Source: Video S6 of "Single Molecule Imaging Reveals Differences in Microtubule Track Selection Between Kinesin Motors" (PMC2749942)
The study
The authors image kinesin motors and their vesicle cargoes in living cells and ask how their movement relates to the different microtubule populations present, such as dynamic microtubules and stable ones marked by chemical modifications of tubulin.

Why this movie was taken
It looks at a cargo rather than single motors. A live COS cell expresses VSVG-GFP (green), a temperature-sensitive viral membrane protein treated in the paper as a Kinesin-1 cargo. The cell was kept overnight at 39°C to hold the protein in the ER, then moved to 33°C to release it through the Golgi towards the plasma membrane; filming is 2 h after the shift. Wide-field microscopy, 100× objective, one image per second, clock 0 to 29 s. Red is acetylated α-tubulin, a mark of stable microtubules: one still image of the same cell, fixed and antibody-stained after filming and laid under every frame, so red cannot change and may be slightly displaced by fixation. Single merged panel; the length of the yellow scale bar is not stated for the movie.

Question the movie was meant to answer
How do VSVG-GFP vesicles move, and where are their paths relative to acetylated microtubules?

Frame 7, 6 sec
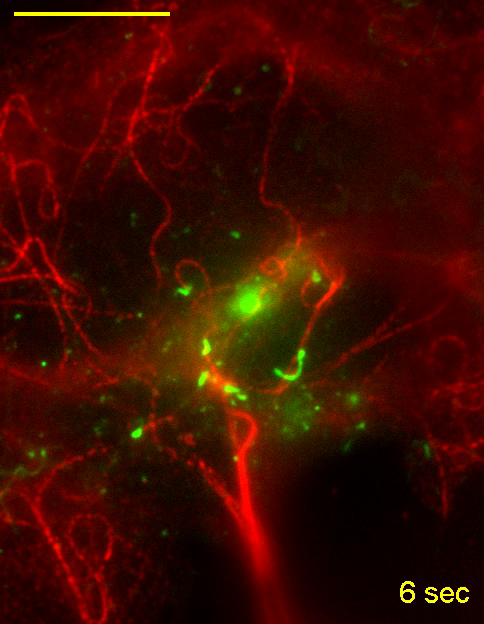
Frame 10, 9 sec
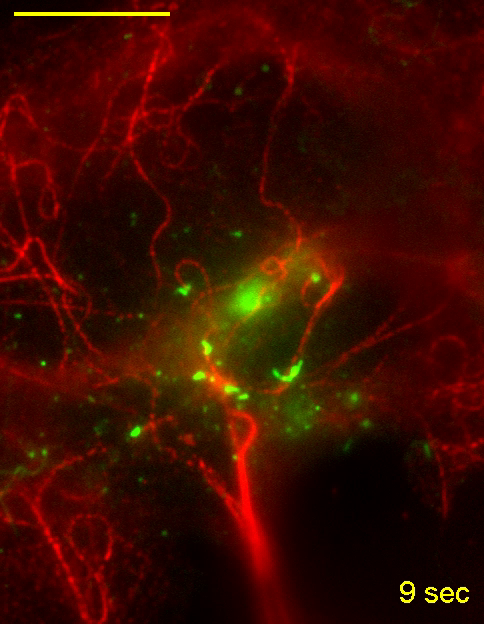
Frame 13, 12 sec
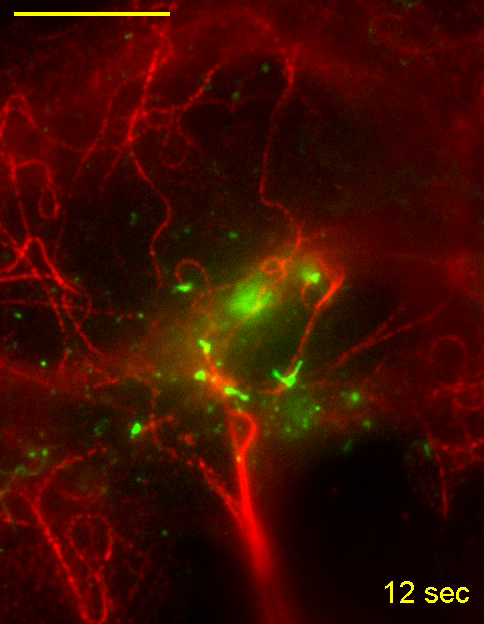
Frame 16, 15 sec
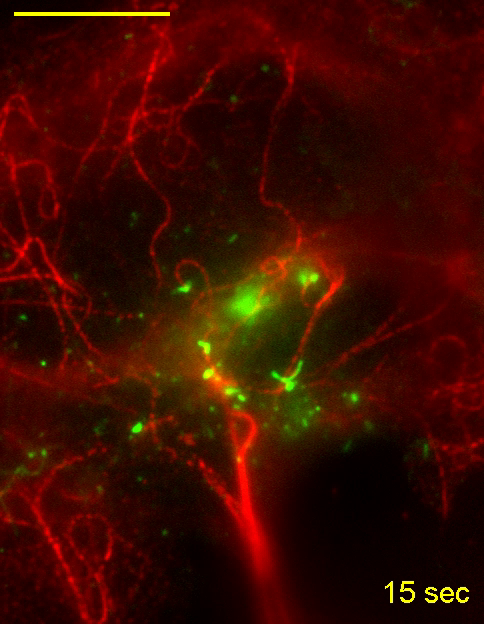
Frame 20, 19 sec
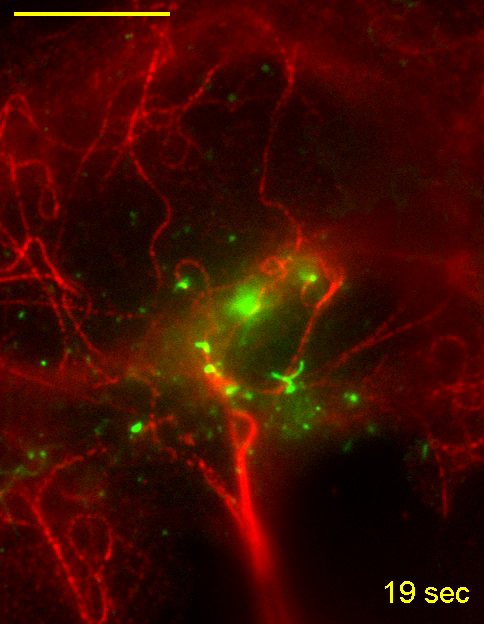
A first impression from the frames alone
Two cargoes share the straight track but part at the same place, suggesting a hidden track branch. Seen: the lead carrier lies on the acetylated line along the straight stretch. It then sits slightly to one side where it meets the tubule arm (frame 7), and later its bulk edges across and off the curve. According to the notes, the fainter second carrier stays on the acetylated line at that place (frames 26-27). Inference: because both match the line higher up, a uniform misalignment of the fixed image does not explain the parting. A second, unlabelled microtubule may leave the acetylated one there, or the VSVG arm may guide only the lead carrier. Local movement of the microtubule during fixation remains possible.

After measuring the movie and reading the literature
Two cargoes separate at a visible track fork
In one cell, two membrane carriers coming down the same line near the Golgi end up about 0.4 micrometres apart where the paper's own stained image shows the line splitting into two labelled strands, so a hidden track is not needed to explain the parting, although track movement is not excluded.

What could not be tested comes first. There is no total-tubulin image of this cell and no live image of the track, so which filament each carrier is bound to is unknown. Everything below concerns one cell, one fork, one bright carrier and one faint carrier seen past the fork in two frames.

A bright VSVG carrier runs down an acetylated line beside the Golgi and meets the arm of a bent VSVG tubule at frame 7. About twenty seconds later fainter carriers follow. The first reader saw them part at the tubule and suggested a hidden branch.

The parting is real but less tidy than described. The lead already runs 0.3-3.2 pixels to the right of the red line in frames 1-7, and the faint spots slightly left. The gap is about 2-3.5 pixels on the straight part and about 6-7 (roughly 0.4 µm) beside the arm. The two faint spots are well above noise and drift is small. The supposed second carrier is two, as the paper's montage marks.

The branch, however, is not hidden. The paper's unmerged acetyl-tubulin panel of this cell shows a second stained strand exactly there, and the movie's red channel has the same two ridges. It is not bleed-through: the red profile stays put while the green arm moves, and the tubule's other arm gives no red. In 6 of 6 frames from 7 to 12 the lead is within 0.8 pixels of the right ridge, though there its head overlaps the arm.

Several measurements go against a clean two-strand story. The faint spots lie 1.4-3.4 pixels outside the left ridge. One slow spot above the fork moved 4.5 pixels sideways in two seconds. A single left strand shifted by 4 pixels would fit the lead about as well as two strands. No constant shift fits both carriers, but a shift changing over time would (all), and the authors report that microtubules move during filming. Against that, in frame 26 two spots sit on opposite sides of the line at once near the fork, one of them weak.

I therefore hold, at about 60%, that carriers spread over at least two acetylated strands that open out here; that each keeps to its own strand is inference.

The source paper shows the strands but never discusses a fork. Nearest is PMC5482975: vesicles choosing at microtubule crossings, with a warning that fixation can mimic sideways deviation. What is new is one VSVG example. The loose end is that from frame 13 the lead's head is off every visible acetylated ridge; the total-tubulin stain not shown for this cell could settle it.

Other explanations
1. Local track movement between f7 and f26 or at fixation, about 22%. For: a time-varying shift of about 6 px fits both carriers, and a slow spot moves 4.5 px sideways in 2 s at u 35; the paper shows microtubules shifting (Fig S2) and the population shifting on fixation; the arm swings by 3 px. Against: opposite-side spots in one frame; stage drift small; two resolved strands where the carriers go.
2. The lead docks on or rides along the VSVG arm without choosing a track, about 12%. For: it meets the arm tip at f7 and follows it. Against: not exclusive; the arm ends near the right strand.
3. Unlabelled microtubule, as first proposed, about 6% for the initial parting. Nothing excludes it; a labelled strand makes it unnecessary. More open for f13-30, when the head is off every acetylated ridge.
4. Noise, bleed-through or codec: excluded as sole cause.

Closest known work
Nearest: PMC5482975 (opened in passages): endolysosomes pass, pause, switch or reverse at microtubule intersections, and move off-axis (about 83 nm in xy); it warns that microtubule movement before or during fixation mimics sideways deviation, so 2D offsets alone are unreliable. Same: cargo track compared with fixed microtubules, choice at a crossing. Differs: endolysosomes, super-resolution, 3D. Left as new: only one VSVG example at a fork of acetylated strands.
PMC2749942 (source, opened): same cell, shows both strands and several carriers on one line; does not comment on different strands.
PMC7710357 (opened in passages): Rab6 vesicles with KIF5B and KIF13B, sub-pixel localisation; no fork in the passages read.
PMC10645962 (abstract opening only): cargo tracks reveal cytoskeletal highways at sub-diffraction resolution.

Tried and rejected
Whole-image phase correlation suggested 2 px of late drift; 50 individually fitted spots did not support it. Bleed-through of the arm into red: rejected. Compression blocks surround the arm in red, so the strand was checked in the separate figure panel. Faint spots as noise: rejected. One constant misregistration: no single shift fits both carriers, best +4 (left strand only) or +1 (two strands) for the lead, -2 for the faint. A shift that varies in time was not rejected. Gaussian fits of f6 and f7 that included the arm were replaced.

